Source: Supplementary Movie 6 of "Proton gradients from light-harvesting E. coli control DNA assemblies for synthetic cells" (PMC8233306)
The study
The authors engineer E. coli to overexpress xenorhodopsin, a light-driven pump that moves protons into the cell, fused to a fluorescent tag (GFP or mCherry). They combine these bacteria with synthetic cell-sized compartments and pH-sensitive DNA, and test what illumination does to the system.

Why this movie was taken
It tests the bacteria as external actuators, outside a giant unilamellar lipid vesicle (GUV). One GUV is surrounded by E. coli (OD600 about 20) in unbuffered 150 mM NaCl and 5 mM MgCl2, with 0.6 µM cholesterol-tagged DNA, which anchors in membranes, and 0.4 µM pH-sensitive triplex-forming DNA, which has a section complementary to it. The triplex-forming DNA is imaged with 561 nm excitation, so it is probably the red channel; green is probably the GFP-tagged bacteria, but the colours are not stated. Confocal time series, single panel, after a title card. The sample was kept 25 min in the dark, then lit with white light for 15 min; the printed clock ends at 60 min. Scale bar 20 µm.

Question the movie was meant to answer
How is the triplex-forming DNA distributed relative to the GUV over time, and does this differ before, during and after illumination?

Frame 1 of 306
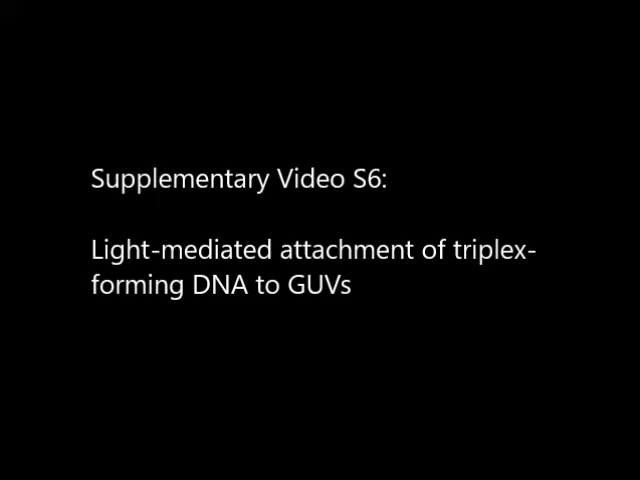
The system pairs living bacteria with a synthetic cell. The E. coli carry xenorhodopsin, a retinal-bound pump that uses light to move protons from the medium into the cytoplasm, the reverse of the outward pumping by bacteriorhodopsin. Dense bacteria in unbuffered salt should therefore make the medium around the GUV more alkaline when lit. In the dark, leakage and ordinary metabolism, including acid secretion, should let the pH fall back.

The GUV's lipid bilayer holds cholesterol-tagged DNA, which acts as a docking strand. The triplex-forming DNA is the pH sensor. Triplexes containing C–G·C⁺ triplets are known to need protonated cytosines, so acid keeps the strand folded, while a pH rise releases the third strand. Here, unfolding would probably expose the section complementary to the docking strand, so that the DNA hybridises to the membrane. The experiment asks whether illuminated bacteria can drive this from outside, and whether the DNA lets go once the light is off.

This opening frame is only a title card, whose wording claims light-mediated attachment. No bacteria, vesicle or DNA are visible yet, so the starting state is unknown. If the model holds, the dark period should show the DNA mostly free in the medium, with little on the GUV.

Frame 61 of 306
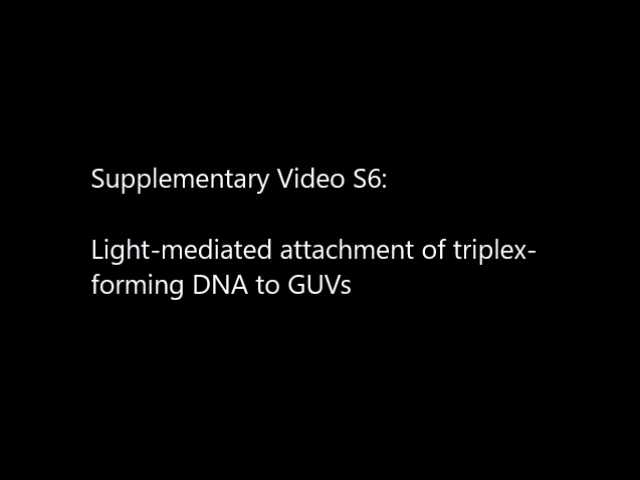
The bacteria, GUV and DNA have still not appeared: the title card stays up through this whole interval, so nothing here bears on pumping, pH or DNA binding. No experimental time has been shown either, so these frames should not be counted as part of the 25 min dark period.

The dark baseline, once it comes, will matter for one more reason. Cholesterol-tagged DNA can in principle insert into any accessible membrane, so the bacterial outer surface could compete with the GUV for it, although the lipopolysaccharide coat of E. coli probably limits this. Triplex-forming DNA on the GUV rim would therefore need to be compared both with the DNA left in the medium and with any signal on the bacteria, before and after the light comes on.

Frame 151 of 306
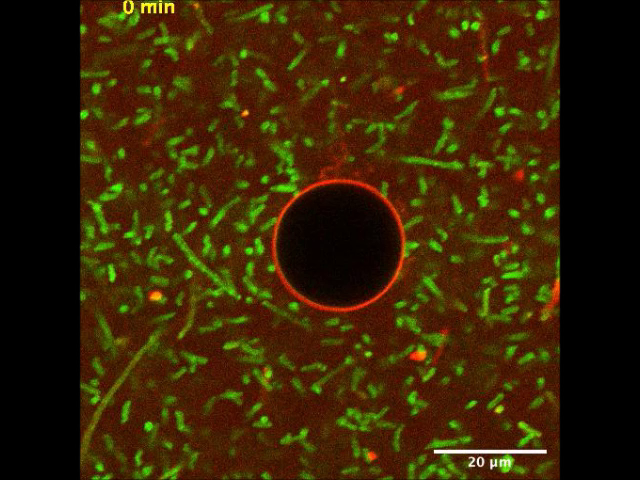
At the start of the clock, the GUV already carries triplex-forming DNA: assuming the 561 nm signal is that strand, it forms a bright, continuous rim, with a dimmer pool free in the medium. This corrects my expectation of little DNA on the GUV before illumination. Probably the fresh unbuffered medium is not yet acidic enough to keep the triplex folded, so the strand can hybridise to the cholesterol-anchored DNA; some pH-independent binding is also possible. Bacterial acidification in the dark could then release it, making loss from the rim the next test.

The bilayer is sealed, since the roughly 23 µm lumen excludes both DNA and bacteria. Most E. coli, marked by the probable xenorhodopsin-GFP, show no clear DNA coat, which supports weak anchoring in their outer surface. A few DNA-bright bodies may be damaged cells or lipid debris. Some bacteria are long filaments, perhaps because protein overexpression impaired division.

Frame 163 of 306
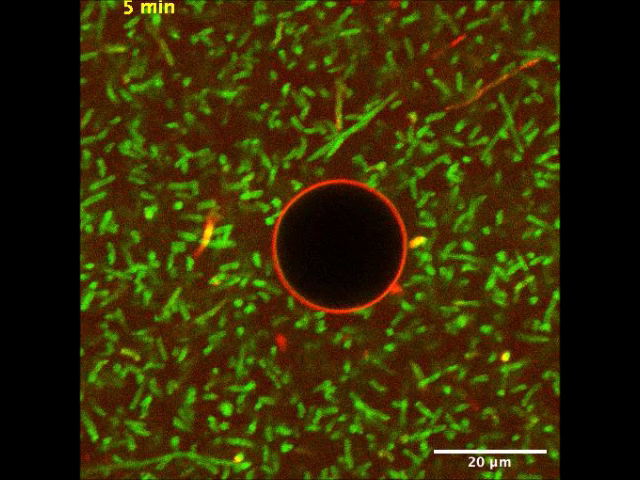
The triplex-forming DNA stays on the GUV through the first five minutes of darkness: its rim remains bright and continuous, with no clear loss and no obvious rise in the free pool in the medium. So the bacteria have probably not yet acidified their surroundings enough to refold the strand. Refolding might also be slow, because the triplex must compete with an already formed duplex on the membrane. The membrane still seals the lumen against both DNA and bacteria.

The E. coli have rearranged completely and more of them now lie in this plane, probably because cells denser than the medium are settling; growth is unlikely in plain salt over five minutes. More cells close to the GUV could raise local acid output, but proton diffusion should even this out quickly. Most bacteria still lack a DNA coat. The few carrying both signals are consistent with damaged cells, and a small DNA-bright body now touching the GUV is probably lipid debris or a small vesicle.

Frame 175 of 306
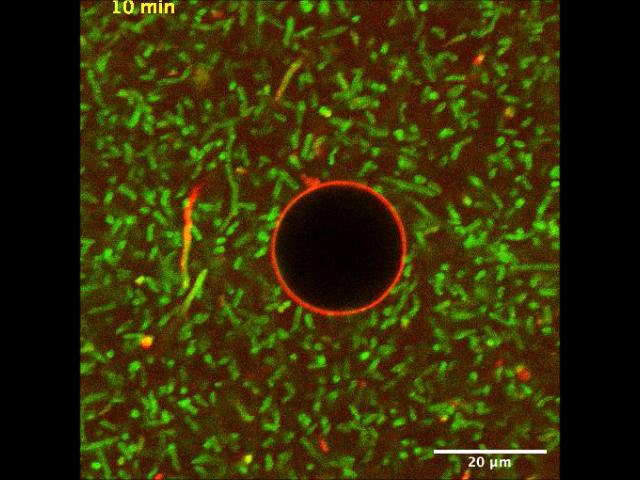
The triplex-forming DNA is still docked on the GUV after ten minutes of dark. Its rim stays continuous and exactly as bright as five minutes ago, so nothing has been released. If the bacteria are acidifying the medium, the pH has probably not yet fallen far enough to favour the folded triplex, or the membrane duplex opens slowly. The vesicle keeps its size and its lumen stays dark, so the rim signal comes from an intact bilayer.

The E. coli have reshuffled again without building a layer on the GUV, which suggests that they act through the shared medium rather than by sticking to the membrane. One filament, about 18 µm long, carries much more DNA signal at one end than at the other, perhaps because its envelope is damaged locally. The DNA-bright body seen on the GUV earlier is gone from its site, and a similar one sits on the opposite side; it may have drifted along the fluid bilayer or be a different particle.

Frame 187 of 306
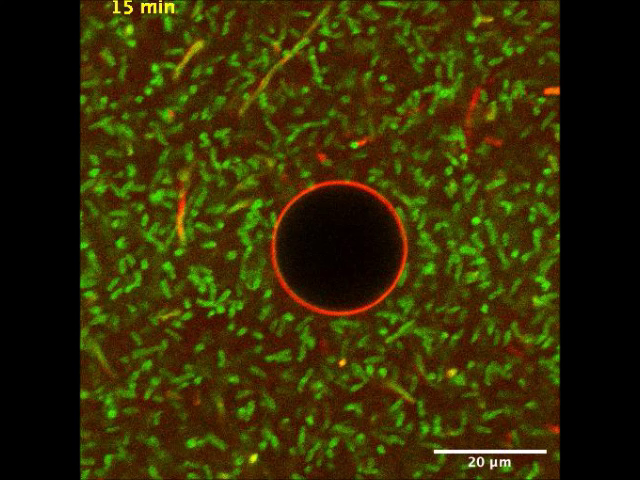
The triplex-forming DNA is still held on the GUV after fifteen minutes of dark, with a continuous rim, no convincing loss and no obvious gain in the free pool. Three dark intervals without release weaken my idea that bacterial acidification would soon strip the membrane. Either the medium remains above the pH at which the triplex folds, or much of this DNA is bound in a way that pH cannot reverse; the rim alone cannot separate these. With so much already docked, light-driven alkalinisation could add only to whatever anchor sites remain free. Brief 561 nm scans may also excite some xenorhodopsin, so the dark is not perfectly pump-free.

The DNA-bright body has left the GUV rim, so its contact was loose, without visible fusion or damage to the bilayer. The E. coli have again exchanged positions, and a few filaments, one about 25 µm long, carry both signals. The strongly DNA-positive filament beside the GUV now looks shorter, probably tilted out of plane, or replaced by another.

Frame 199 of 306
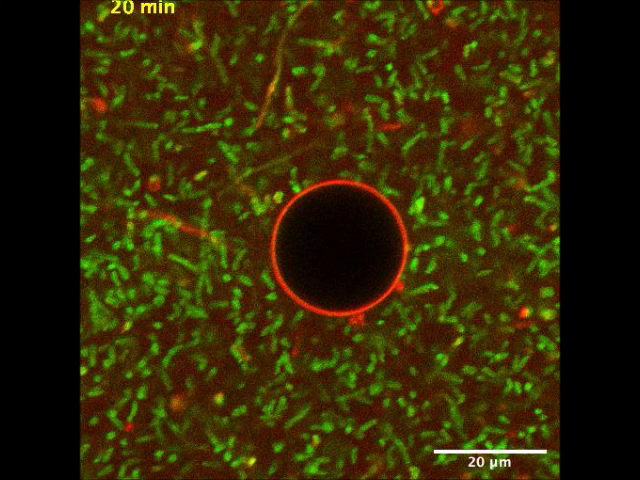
The GUV is holding, and probably slowly gaining, triplex-forming DNA after twenty minutes of dark. Each five-minute step is almost too small to see, but the rim is now about 13% brighter than at the start of the clock, while the medium is about 10% dimmer. Docking therefore continues gently in the dark instead of reversing, perhaps as strands or anchors still find the membrane; a slight drift of the focal plane towards the equator could contribute, since the measured diameter has grown by about 2%. This slow creep is the baseline against which illumination must be judged. I implied earlier that most anchor sites might be full, but cholesterol-DNA was added in excess (0.6 against 0.4 µM). The remaining free strand may therefore be partly folded and unable to dock, leaving room for more binding if pH rises, unless many anchors are lost to aggregates or other membranes.

Two small DNA-bright bodies now touch the GUV where none sat five minutes ago. They are probably lipid or DNA aggregates, or damaged-cell fragments, that drifted in; the bilayer stays round and its lumen dark. The E. coli keep exchanging positions without coating the GUV, and a DNA-positive filament nearby lies at a new angle, if it is the same cell.

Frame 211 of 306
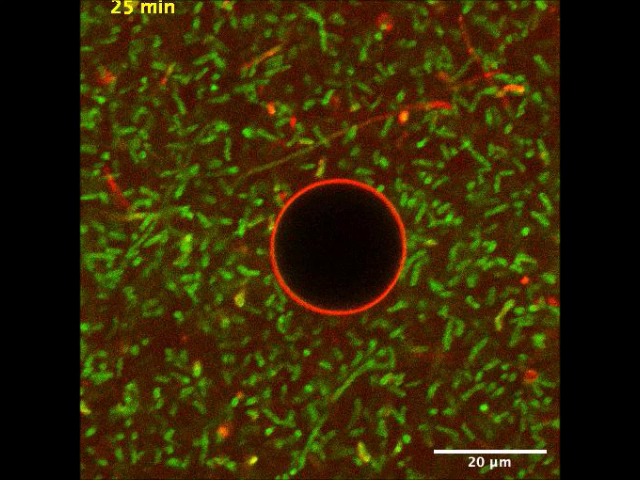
The GUV ends the 25 min dark period with its triplex-forming DNA still docked. The rim is only about 2% brighter than five minutes ago, so the slow dark gain, about 15% in all, is flattening. Bacterial metabolism has not released DNA from the membrane at any point in the dark; if anything, the free pool has thinned by about a tenth, through docking, bleaching or both. Nothing yet marks the light as on, so I take this as the last dark state. If xenorhodopsin then draws protons out of the medium, the rim should brighten well beyond this slow creep; an unchanged rim would suggest that little foldable strand remains.

Both DNA-bright bodies have left the membrane, so they too were loosely held. Near the GUV, a filament about 40 µm long carries most of its DNA signal towards one end, consistent with local envelope damage. Its fainter half lies where a dim filament lay before, so it may be the same cell tilting into the plane.

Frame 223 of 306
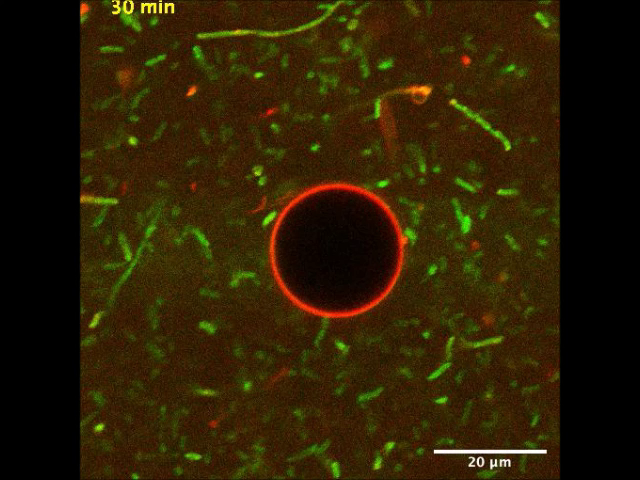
The GUV has gained triplex-forming DNA within the first five minutes of scheduled illumination: its rim signal is about a quarter higher, a larger step than the whole 25 min of dark produced. That is the response expected if xenorhodopsin draws protons out of the medium and unfolds strands that can then dock. Xenorhodopsin in unbuffered E. coli suspensions is known to raise the pH in light (PMC5118547). The medium dims by about 15% at the same moment, which excludes a simple rise in detector gain. Focus is a weaker objection: the diameter is about 2% smaller, so the plane may lie up to roughly 2.5 µm off the equator, which could broaden the rim somewhat.

The E. coli also change: they cover about half the area they did in this plane. Settling, or refocusing when the light was switched on, is likelier than lysis. The medium's dimming coincides with this, so it may reflect a different imaging plane as much as DNA taken up by membranes. The pumping cells need not be near the GUV, because the pH change would spread through the shared medium.

A DNA-bright body now touches the GUV beside a bacterium. The DNA-rich end of the long filament seen at the close of the dark period is still in place, and now shows a small ring, probably a membrane bleb from a damaged envelope or an attached lipid vesicle.

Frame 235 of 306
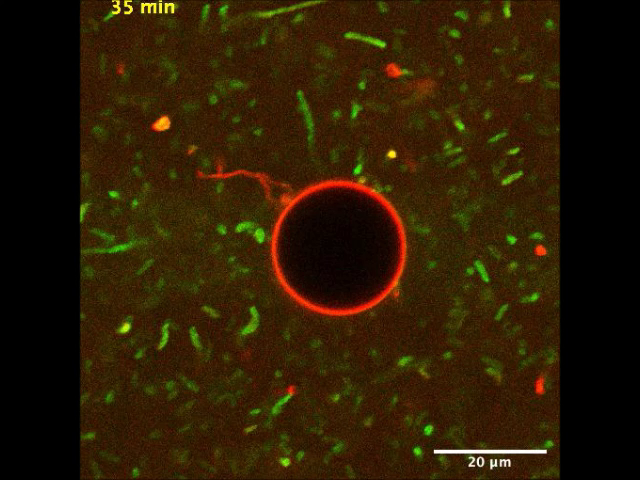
The GUV is still loading triplex-forming DNA ten minutes into the scheduled light: its rim signal has risen by a further 14% or so since 30 min, with the plane and the free pool unchanged. Because the vesicle's diameter is the same as five minutes ago, this second rise is hard to blame on focus, and it fits xenorhodopsin continuing to hold the medium alkaline while freed strands find anchors. More than a third of the rim is now at the display's ceiling, so the true gain is probably larger.

A branched, DNA-coated thread, about 17 µm long, meets the membrane and carries almost no GFP, so it is probably a lipid tubule rather than a bacterial filament. Short DNA-positive pieces lay at the same site five minutes ago, and a fainter looped thread touched the GUV at the start of the clock, so it may have swung into the plane rather than grown. Cholesterol-DNA crowding one leaflet could favour outward tubules, but residue from vesicle preparation is equally possible. The GUV keeps its dark lumen, so the bilayer remains sealed. The E. coli stay sparse in this plane.

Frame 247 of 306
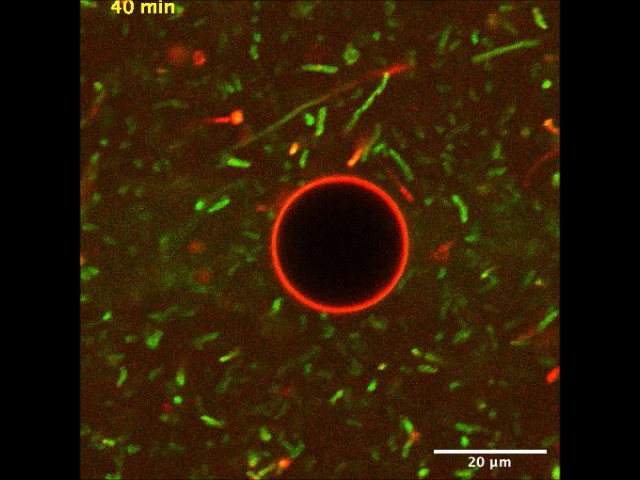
The GUV reaches the end of the scheduled 15 min of light with its triplex-forming DNA at a plateau. The rim is as bright as five minutes ago, about 40% above the last dark value, and the free pool has not changed. Docking was therefore concentrated in the first ten minutes of light. Xenorhodopsin may have brought proton uptake into balance with leakage back out of the cells, or few foldable strands or free anchors remain; part of the levelling is also display saturation, which would hide a small further gain. The coming dark period can help: loss from the rim would show fast pH control, while persistence would fit a membrane duplex that opens slowly.

The branched thread is gone, leaving only a faint DNA-positive haze outside the membrane where it met the GUV. It probably swung out of plane or detached. The vesicle's lumen is still dark, so the bilayer stays sealed.

E. coli remain sparse in this plane, covering about half the area they did in the dark, over a diffuse GFP haze that probably comes from cells out of focus. A filament about 35 µm long carries DNA mainly at one end and lies where the one at the end of the dark period lay, so it is probably the same cell.

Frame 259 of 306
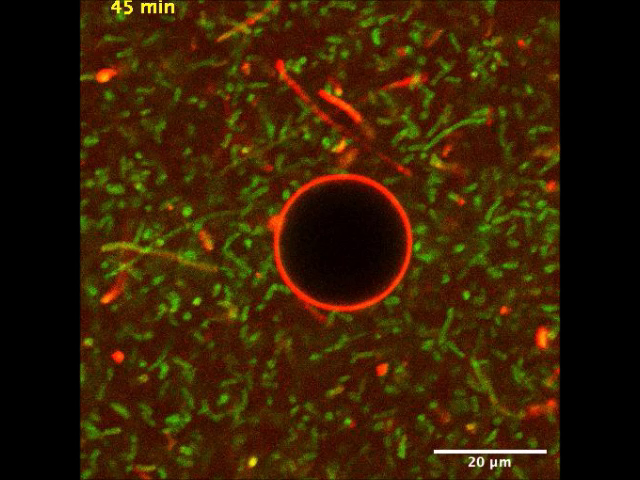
The GUV keeps the triplex-forming DNA it gained in light, five minutes into the scheduled second dark period: the rim has slipped by only about 4%. With xenorhodopsin no longer driven, protons should leak out of the cells and metabolic acid should lower the medium's pH. Either that has not yet gone far enough, or strands already hybridised at the membrane come off slowly. The vesicle's diameter, the cell density and the brightness of the medium are all back near their dark values, yet the rim stays more than a third brighter than at 25 min. Focus and detector gain therefore cannot explain the gain made in light.

Far more E. coli now crowd this plane, too many for growth in five minutes, and the medium's DNA signal recovers with them by about a sixth. The rim lost far too little to suggest that it supplied this, so the earlier dip was probably mostly a change of imaging plane. The cells have probably come back through refocusing or mixing, because settling alone would not bring them in after removing them.

DNA-bright bodies and filaments are also clearly more common than at similar cell density before the light. More strands may be docking on damaged cells or on debris carrying cholesterol-DNA, though settling could also have gathered them. One such body touches the GUV near where the haze lay, and a short DNA-positive strand meets the membrane farther along.

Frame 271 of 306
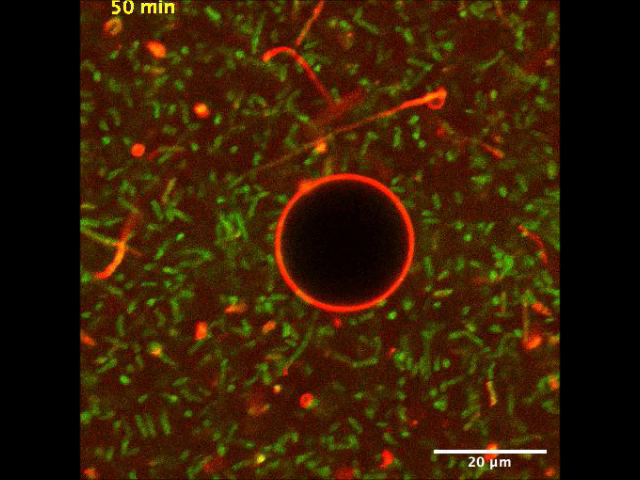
The GUV still holds its triplex-forming DNA ten minutes into the scheduled second dark period. The rim is continuous and as bright as five minutes ago, and the free pool shows no gain, so stopping xenorhodopsin has not produced visible release. In the paper's bulk pH-dye movie of light-driven E. coli, alkalinisation largely fades within five to ten minutes of darkness. If that holds here, a membrane duplex that opens slowly is likelier than a medium still too alkaline for refolding. The triplex itself can switch within seconds in another surface-bound design (PMC13051421), so refolding is probably blocked by the existing duplex.

A DNA-bright body touches the GUV about 8 µm around the rim from the earlier contact. If it is the same one, it is tethered in a fluid bilayer and slides along it.

A filament about 40 µm long carries its DNA towards one end, where a 3 µm hollow ring sits. This links the one-ended DNA signal and the ring seen separately before, and fits a membrane bleb at a damaged envelope, though an attached lipid vesicle is possible. E. coli remain dense, without coating the GUV.

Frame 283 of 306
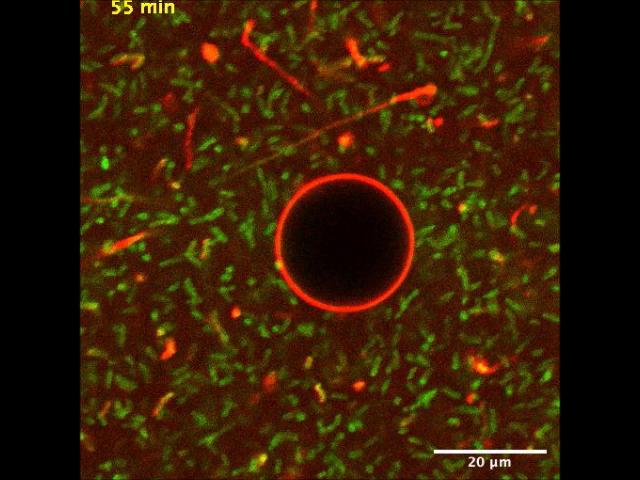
The GUV still carries its triplex-forming DNA fifteen minutes into the scheduled second dark period, a dark time now as long as the illumination. The rim is continuous and unchanged, still more than a third brighter than at the end of the first dark period, with no gain in the free pool, so the docking gained under light has not reversed. A membrane duplex that opens slowly remains the likeliest reason; a medium kept alkaline, or too little acid from the bacteria to refold the strand, is possible.

The DNA-bright body has left the membrane, which weakens my suggestion of a tether sliding along the bilayer.

The 40 µm filament with the terminal ring has moved only a micrometre or two, while the short E. coli around it have completely rearranged. Long rods diffuse and turn much more slowly, so Brownian motion, without strong flow, probably explains both. Beside it, a DNA-rich, GFP-poor thread, probably the hooked one seen earlier, has shifted and straightened; that flexibility suits a lipid tubule or a bacterium that has lost turgor.

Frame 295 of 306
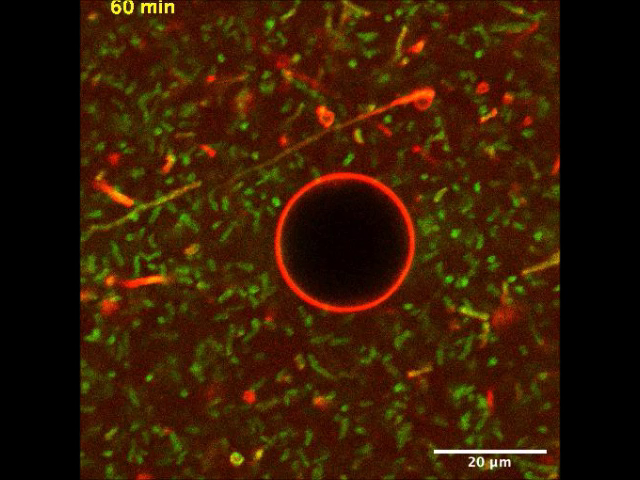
The GUV ends the recording still coated with triplex-forming DNA, after about twenty minutes of scheduled darkness. The rim is continuous and as bright as five minutes ago, with no gain in the free pool. The DNA was therefore on the membrane before, during and after light: it crept up slowly in the dark, stepped up by about 40% in the first ten minutes of light, and then stayed. That step fits xenorhodopsin drawing protons from the medium. It outlasts the return of focus, cell density and medium signal to their dark values, so it is real added DNA, but pH readings and a non-pumping control would be needed to show that pH caused it.

A bacterium-sized spot touching the rim has gone, so that contact was loose too. The 40 µm filament remains in place, its terminal ring clearer. Elsewhere, a ring about 2.5 µm wide carries both GFP and DNA signal, as expected if xenorhodopsin-GFP lies in the membrane of a swollen, damaged cell. This makes bacterial blebbing more plausible for the other rings, though those poor in GFP could still be lipid vesicles. Intact E. coli carry about a quarter less GFP signal than at the end of the first dark period, probably from bleaching or a change in depth.

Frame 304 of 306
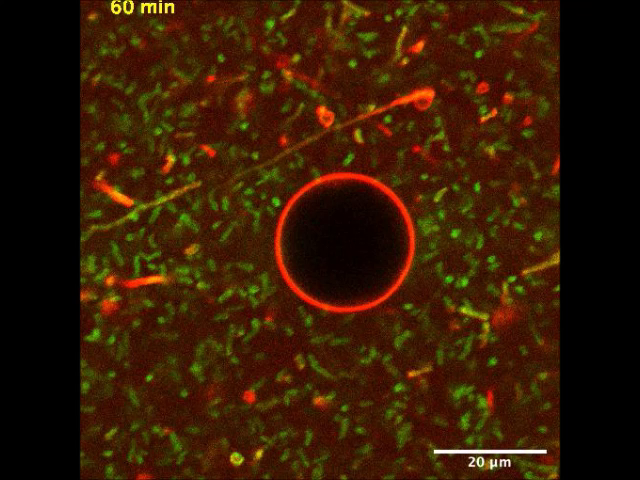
The system has not moved on: the clock still reads 60 min, and every E. coli, filament and ring sits exactly where it was. Freely diffusing short bacteria could not hold still like this, so the last recorded moment is simply being held, and the unchanged rim is not further evidence that the membrane-bound DNA is stable.

The final state therefore stands as described. The GUV is sealed and coated with triplex-forming DNA, a free pool remains in the medium, and most bacteria are uncoated. Docking did not begin with light, since the membrane already carried DNA, but it accelerated sharply once the light was scheduled to be on and did not reverse in the later dark. Xenorhodopsin-driven alkalinisation is the likeliest cause, though nothing in this movie reports pH. The rim now sits at the display's ceiling around more than half its circumference, which hides part of the gain; raw-data ratios of rim to medium would size it better.

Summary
Xenorhodopsin in the E. coli uses light to move protons into the cells, which should make the unbuffered medium more alkaline; in other work, such suspensions do raise the pH in light (PMC5118547). Known triplex chemistry predicts that the sensor strand then unfolds, probably exposing the section that hybridises to cholesterol-tagged DNA on the GUV.

The GUV already carried triplex-forming DNA at 0 min, and its rim crept up by about 15% through 25 min of dark. By 30 min, five minutes into scheduled light, the rim was about a quarter brighter, and it rose by a further 14% or so by 35 min. It then levelled off, slipped by only about 4% by 45 min and stayed constant to 60 min. This fits light-driven docking with a membrane duplex that is slow to open. The lumen remained dark throughout, so the bilayer stayed sealed.

The E. coli constantly rearranged without coating the GUV, as expected if they act through the shared medium. They covered about half their former area in this plane at 30–40 min and were dense again at 45 min.

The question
Largely answered for where the DNA sits, partly for why. Triplex-forming DNA sits on the GUV rim and in the medium, and is excluded from the lumen, before, during and after light. Frames 151–211 show a slow gain in the dark, frames 211–235 the sharp gain under scheduled light, frames 235–247 its plateau, and frames 259–295 its persistence, about 37% above the last dark value. Display saturation makes these figures underestimates. The medium did not brighten with the rim, which excludes detector gain. By 45–60 min the vesicle's diameter, the cell density and the medium were back near their dark values while the rim stayed bright, which argues against focus. The medium dimmed by about 15% at 30–40 min and recovered at 45 min, together with the change in visible cells, so that dip is probably mostly a change of imaging plane.

Attachment does not begin with light, but light accompanies a clear increase, and no reversal appears. The paper's other movies point the same way: in bulk, the light-driven pH rise largely fades within 5–10 min of darkness; DNA origami on a GUV roughly doubles at the first illumination and stays through an hour of dark; and acid can release triplex-forming DNA from droplet edges. Persistence here therefore probably reflects slow release rather than binding that pH cannot affect. One GUV, no pH reading and no non-pumping control still limit the claim that pH caused the gain.

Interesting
1. DNA-positive bodies and filaments are roughly two to three times more common at 45–60 min than in the dark at similar or higher cell density. Cell envelopes may be failing, or the same docking may occur on debris carrying cholesterol-DNA; settling could also collect them. Confident in the increase, low confidence in its cause. Test with a membrane-impermeant death dye, unlit cells and a strand lacking the docking section.

2. A roughly 40 µm filament, probably the same cell near the GUV from 25 to 60 min, concentrates DNA towards one end, beside a hollow ring; another ring carries both signals. This suggests local envelope damage and blebbing, perhaps from protein overexpression. Moderate confidence; an attached lipid vesicle remains possible. Test with separate lipid and outer-membrane labels, without GUVs.

3. E. coli become sparse in the plane early in scheduled light and return only after it, at 45 min. The paper reports that the cells settle, but settling alone would not bring them back, so refocusing, mixing or convection is likely to contribute; lysis is unlikely. Confident in the change, unsure of its cause. Test with z-stacks, tracer beads and non-pumping cells.

